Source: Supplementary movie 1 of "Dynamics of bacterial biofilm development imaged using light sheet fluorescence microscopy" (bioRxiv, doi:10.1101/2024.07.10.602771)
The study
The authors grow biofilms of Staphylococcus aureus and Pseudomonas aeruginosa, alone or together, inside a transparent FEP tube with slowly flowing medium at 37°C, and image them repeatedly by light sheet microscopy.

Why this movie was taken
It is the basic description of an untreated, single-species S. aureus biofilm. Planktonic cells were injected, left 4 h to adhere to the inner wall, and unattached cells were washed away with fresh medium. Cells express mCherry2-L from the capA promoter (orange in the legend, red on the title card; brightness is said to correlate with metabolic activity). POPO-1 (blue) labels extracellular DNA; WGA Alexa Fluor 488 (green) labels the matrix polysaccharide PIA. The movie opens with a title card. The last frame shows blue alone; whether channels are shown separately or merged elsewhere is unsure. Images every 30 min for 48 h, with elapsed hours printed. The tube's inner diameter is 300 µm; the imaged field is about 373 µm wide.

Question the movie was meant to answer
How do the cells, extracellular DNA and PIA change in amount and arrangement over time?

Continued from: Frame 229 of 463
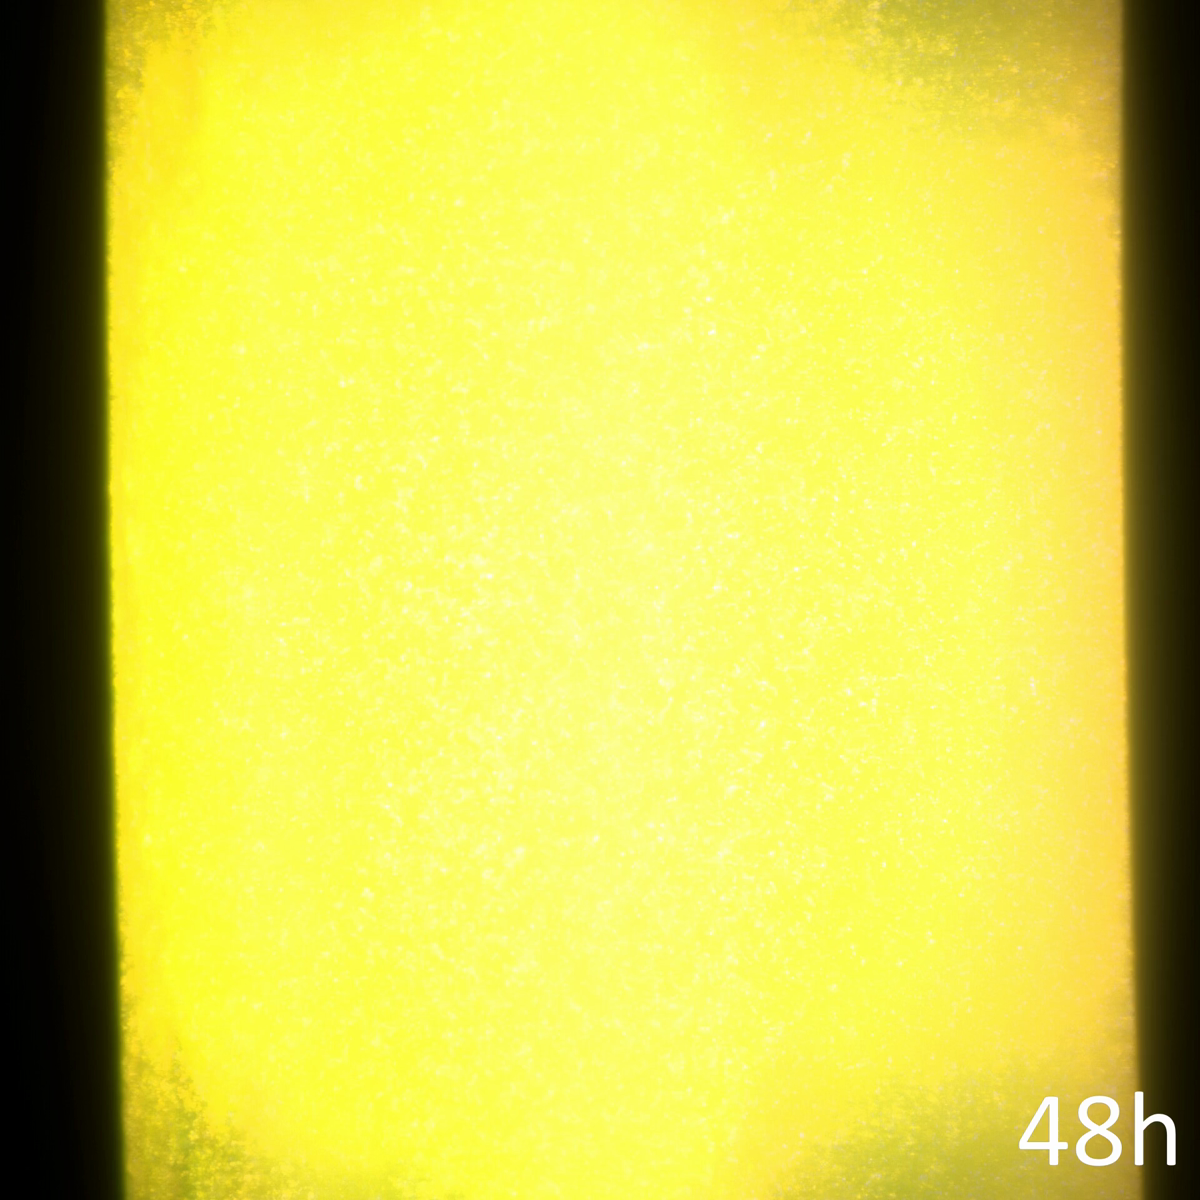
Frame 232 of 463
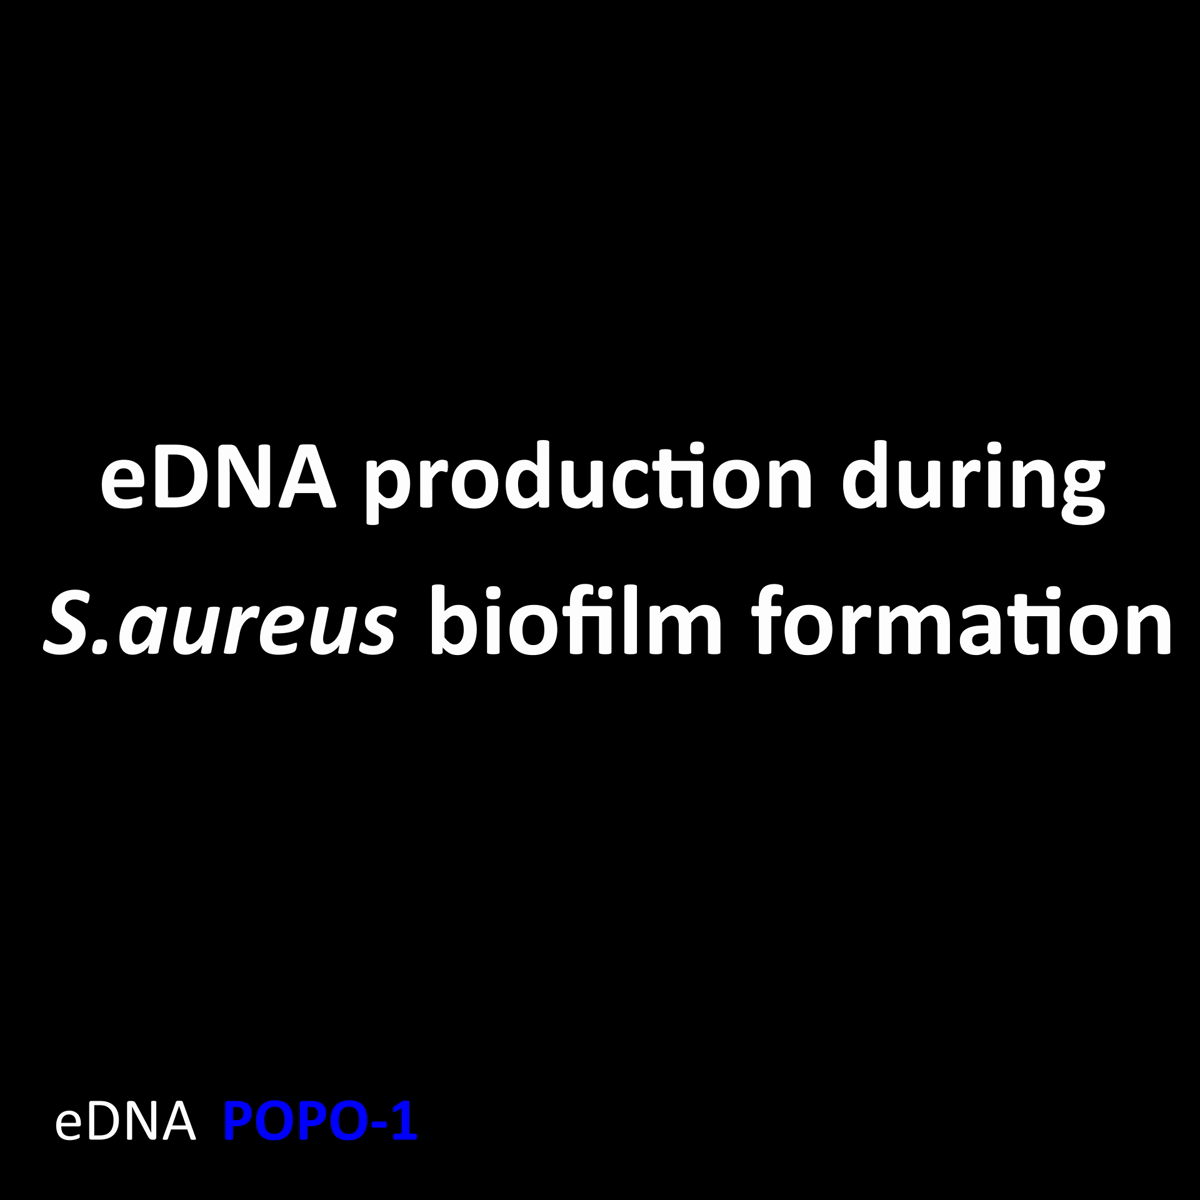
The biofilm shows almost no further change before the merged record ends at 48 h: the cell- and matrix-filled tube keeps its outline and puncta, and POPO-1 slips only slightly lower. The title card that follows introduces extracellular DNA, labelled by POPO-1 alone, and carries no new biological data.

The coming sequence probably replays the same biofilm without the mCherry2-L and WGA signals that partly hid its DNA. It can therefore test whether the slow rise in DNA from about 27 h and the steep one after 41 h are real, and how much DNA was truly lost when the channel closed near 44 h. A real loss would favour washout, displacement or nuclease digestion; persistent signal would mean the late biofilm stays DNA-rich and that the fall reflected a change of imaging settings or depth.

The card says "production", but POPO-1 reports what remains: DNA released, chiefly by lysis in other work, minus DNA degraded or carried off, plus any cells with broken membranes.

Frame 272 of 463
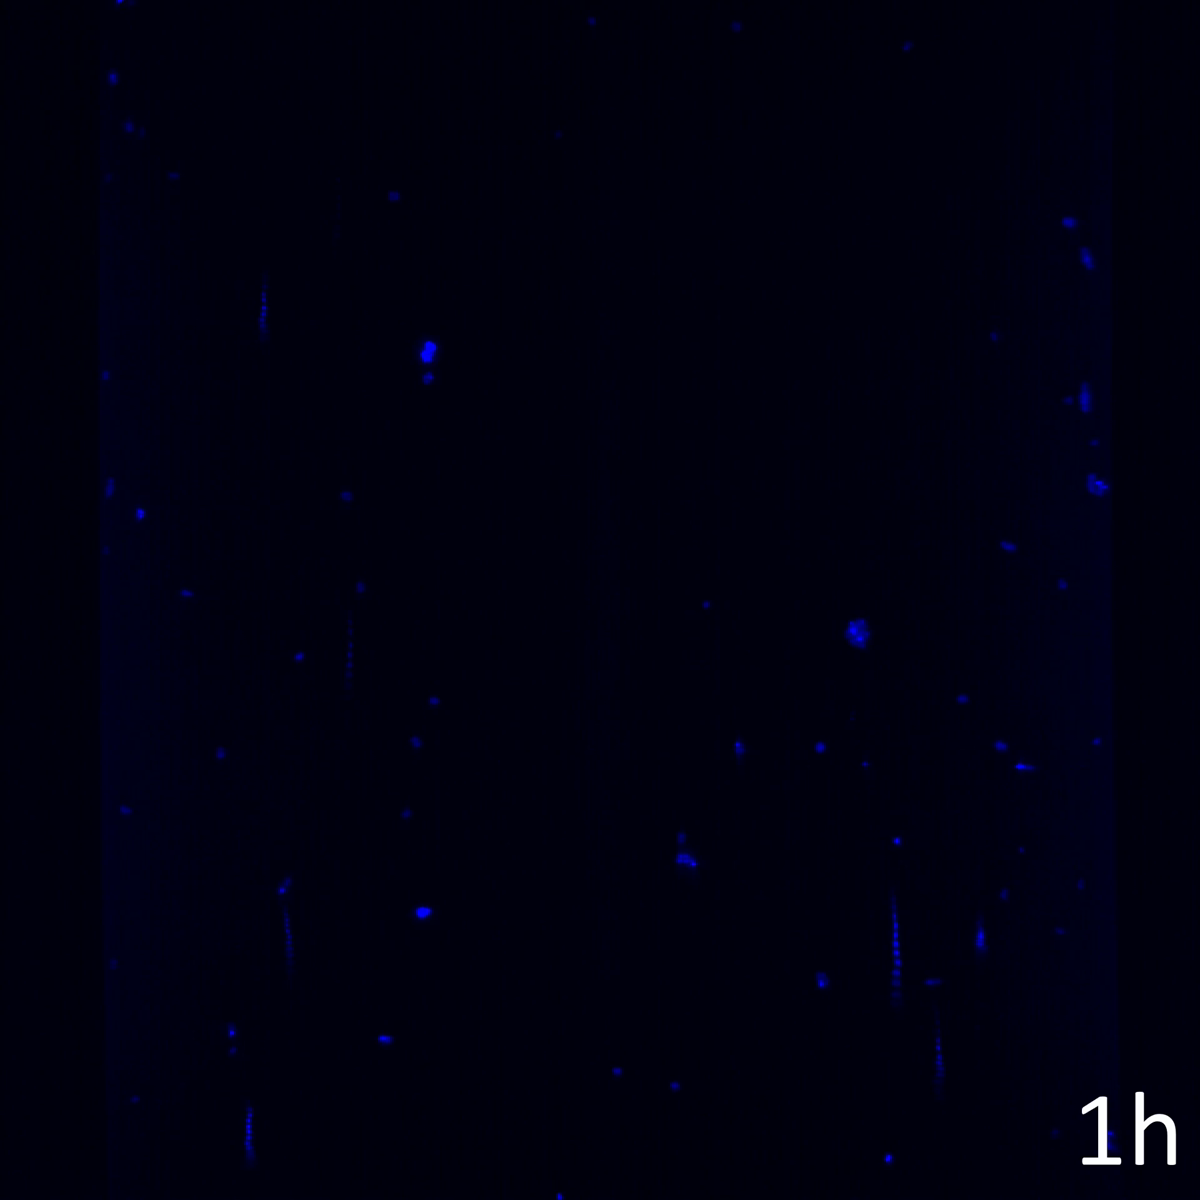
The record returns to the founding biofilm at 1 h with POPO-1 alone, and extracellular DNA is confined to the adherent cells and clumps, with no network between them. About 60 foci are labelled, nearly all those that carry WGA in the merged record; most are weak, and a few clumps are much brighter.

The weak signal could be DNA held on cell surfaces or cells with damaged membranes, although bleed-through from WGA is possible, since foci brighter in WGA also tend to be brighter in POPO-1. The brighter clumps probably trap more DNA or include dead cells carried over from the inoculum, since there has been little time for lysis within a biofilm.

The streaks along the tube axis break into regularly spaced beads, as expected if single particles drifted between successive optical slices, which supports the view that they are not matrix fibres. The faint haze at both walls may be tube background or adsorbed dye rather than a DNA film.

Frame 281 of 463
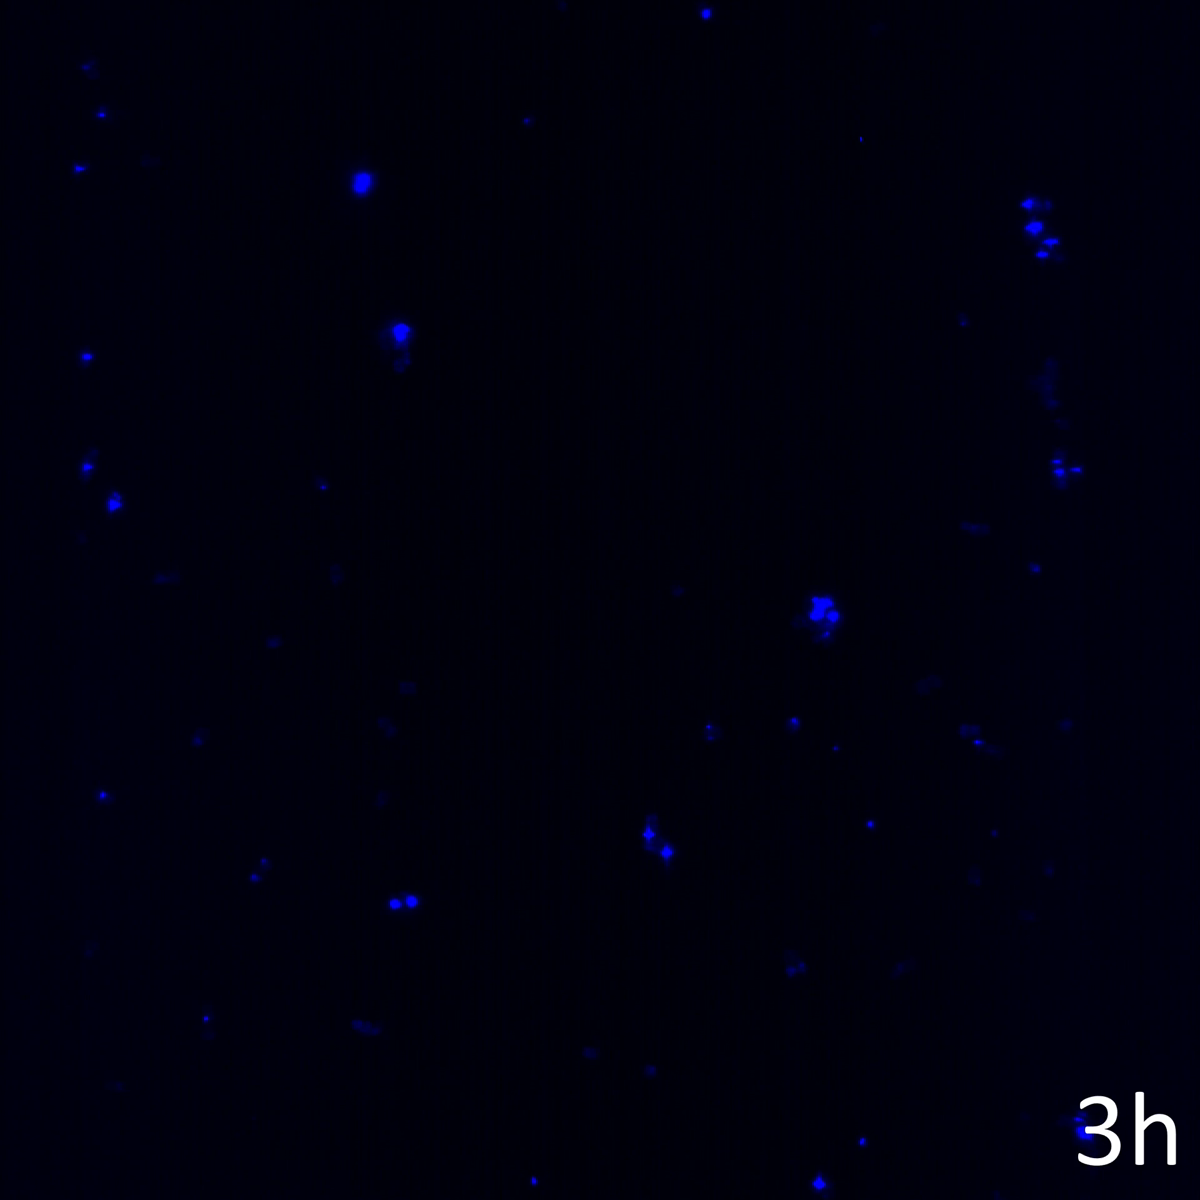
The founding clusters grow in place, but their POPO-1-labelled material at first does not increase in step, as expected if dividing cells stay intact and exclude the dye. Once a slight whole-field drift is discounted, most foci hold their positions from 1 to 3 h. Many weak foci become broader but dimmer, and bright foci fall to about half their starting number before 3 h, while others resolve into a bright spot beside faint neighbours. Division probably dilutes surface-bound DNA among daughters and leaves dead cells or DNA clumps as bright relics, although bleaching or defocus could also dim them. The largest clump becomes lobed and gains a faint fringe, fitting growth around a DNA-rich centre.

In the last step the trend reverses: about a dozen compact bright puncta appear, mostly at foci that had been only faintly labelled, including one about 8 µm across beside the paired clump. This is too abrupt for growth. Individual cells within several young clusters have probably lost membrane integrity, although some DNA-rich debris may have lodged there. Axial streaks dwindle from several to none, suggesting fewer drifting particles as loose material washes out. No DNA network yet links the colonies.

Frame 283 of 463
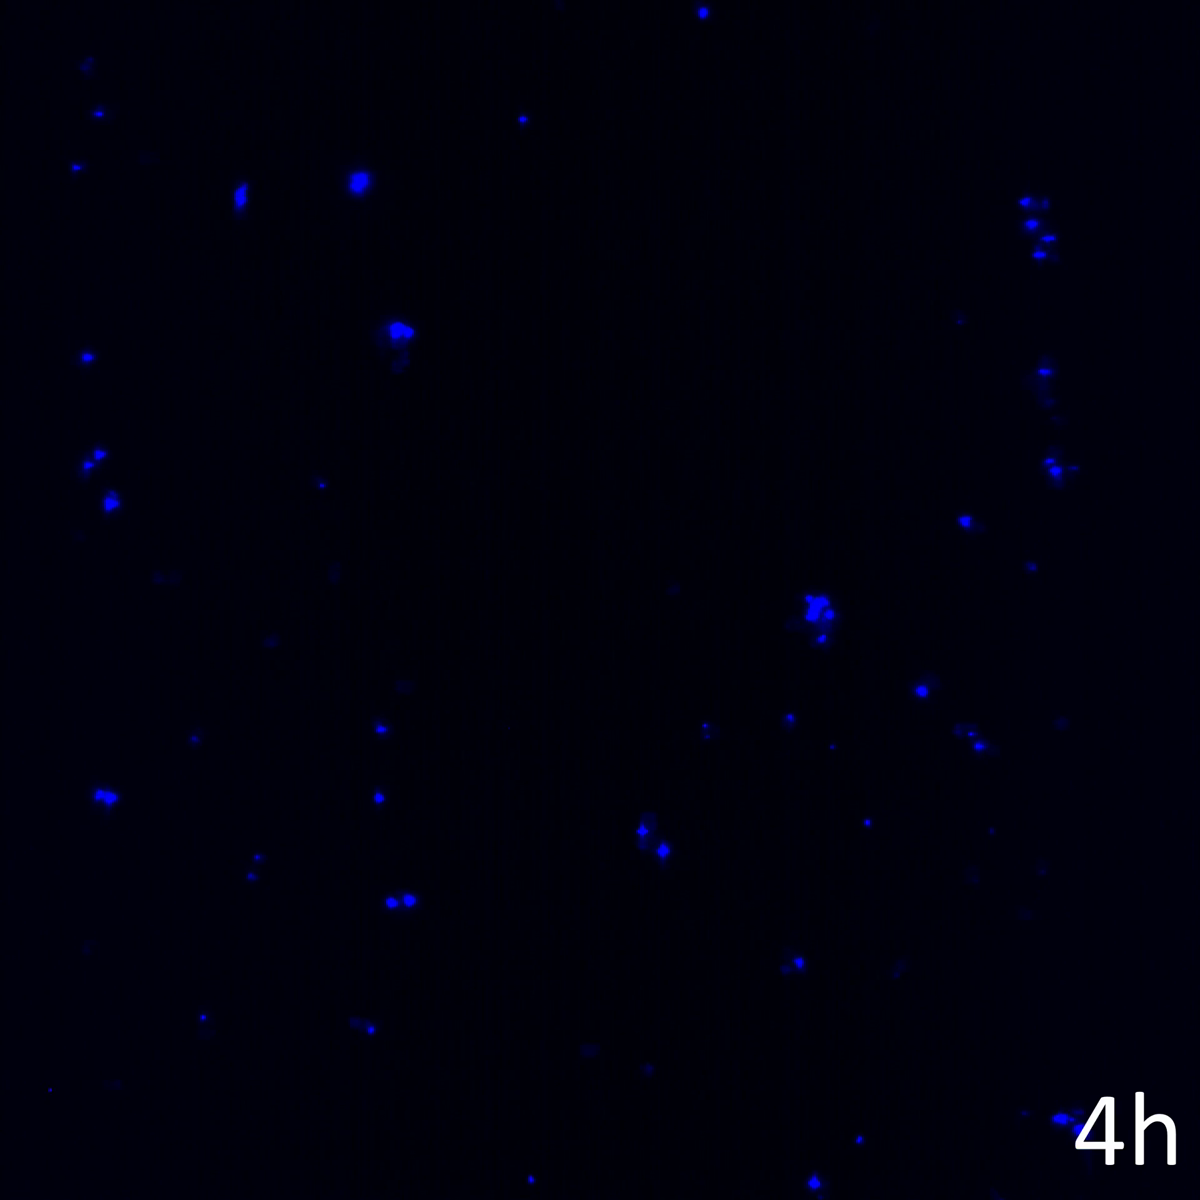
More cells or small cell groups inside the young colonies have probably just lost membrane integrity, continuing the wave of puncta that began by 3 h and making an early, local source of extracellular DNA. In one half-hour step about ten compact POPO-1 puncta appear by 4 h. Eight lie within clusters that were already present but only faintly labelled, and single foci near one wall become pairs. Many other faint clusters stay faint, so this is not a general rise in staining. Such a patchy pattern fits sporadic autolysis, which in other work releases staphylococcal DNA through murein hydrolases. Sticky colonies could instead have captured dead cells or DNA clumps from the flow.

The other two make one elongated focus, about 9 µm long, on bare wall without WGA, which more likely lodged there. The DNA signal remains confined to puncta, with no network between colonies, so soluble DNA is either scarce or washed away.

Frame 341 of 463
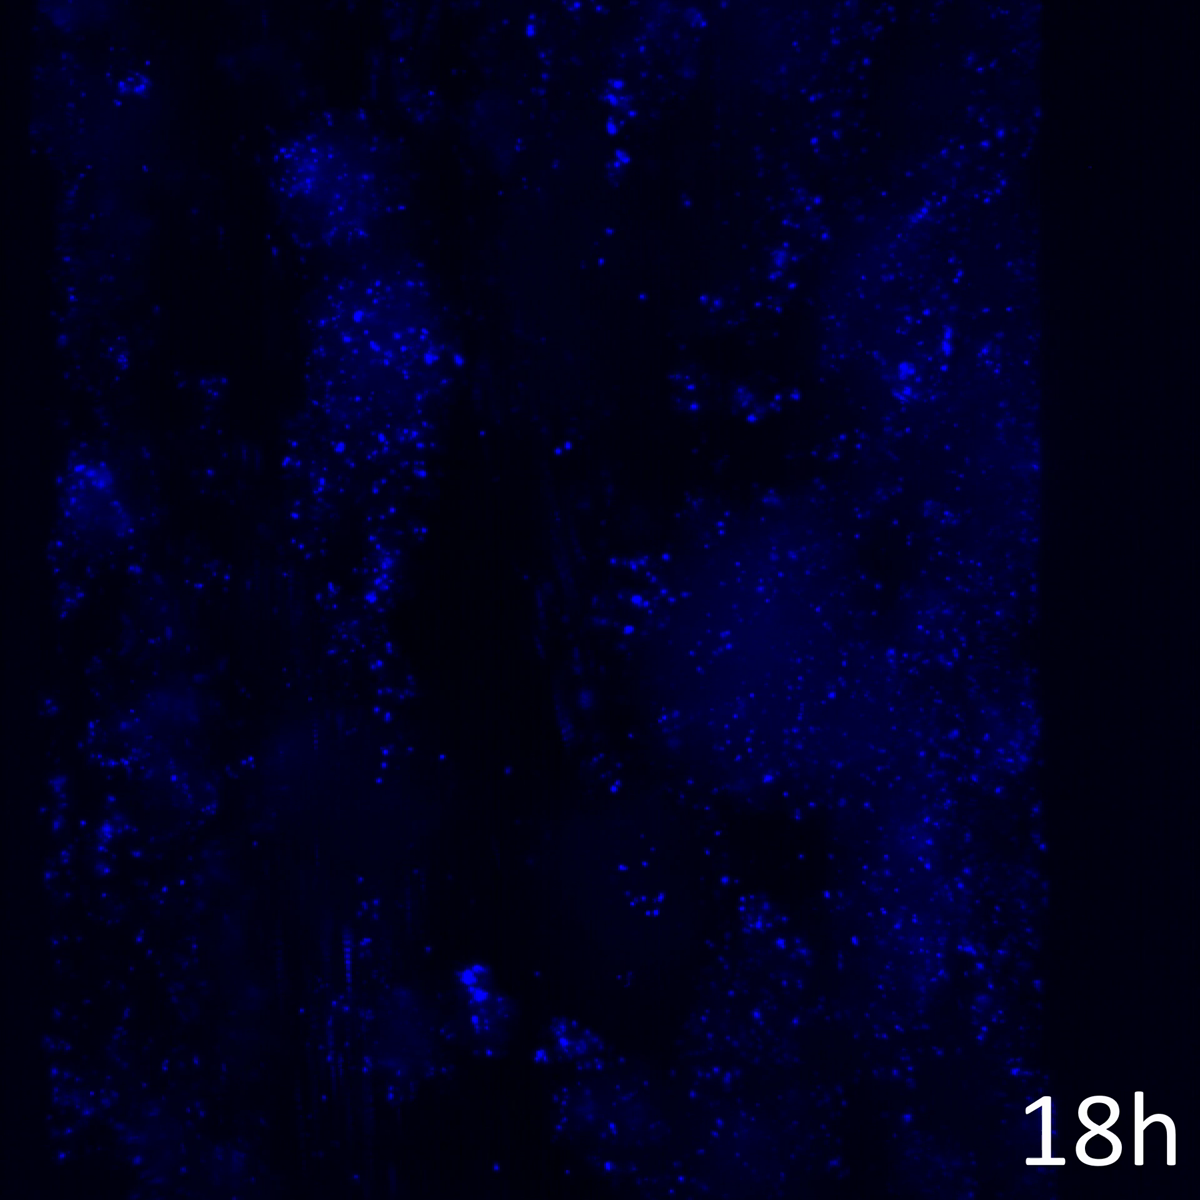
The young biofilm builds a DNA-rich scaffold as its colonies grow, then loses most of it while the biomass stays. From 4 to 11 h, POPO-1 puncta multiply inside the established clusters until they nearly fill them, so lysis or DNA retention now keeps pace with growth, unlike before 3 h. The rise is interrupted near 6 h, when several clusters disappear with their DNA. The crowded puncta at 11 h suggest that the interior "fill" was largely many discrete DNA-rich sites or permeable cells.

The signal stays high to about 12 h, falls by more than half by 15 h, and declines slowly to 18 h, leaving faint haze and scattered puncta within persisting colony outlines. In other work *S. aureus* nuclease degrades matrix DNA and releases cells, but during an exodus that precedes microcolonies (PMC6960292), earlier than this. The displacement of colonies near 11 h came before the fall, so DNA loss cannot explain it; it could have weakened them before the break-up near 17 h. Dye depletion, dilution by unstained cells or bleaching could contribute, but some small clumps stay bright while larger masses fade, arguing against uniform bleaching. Faint axial streaks at 18 h fit drifting DNA-bearing debris.

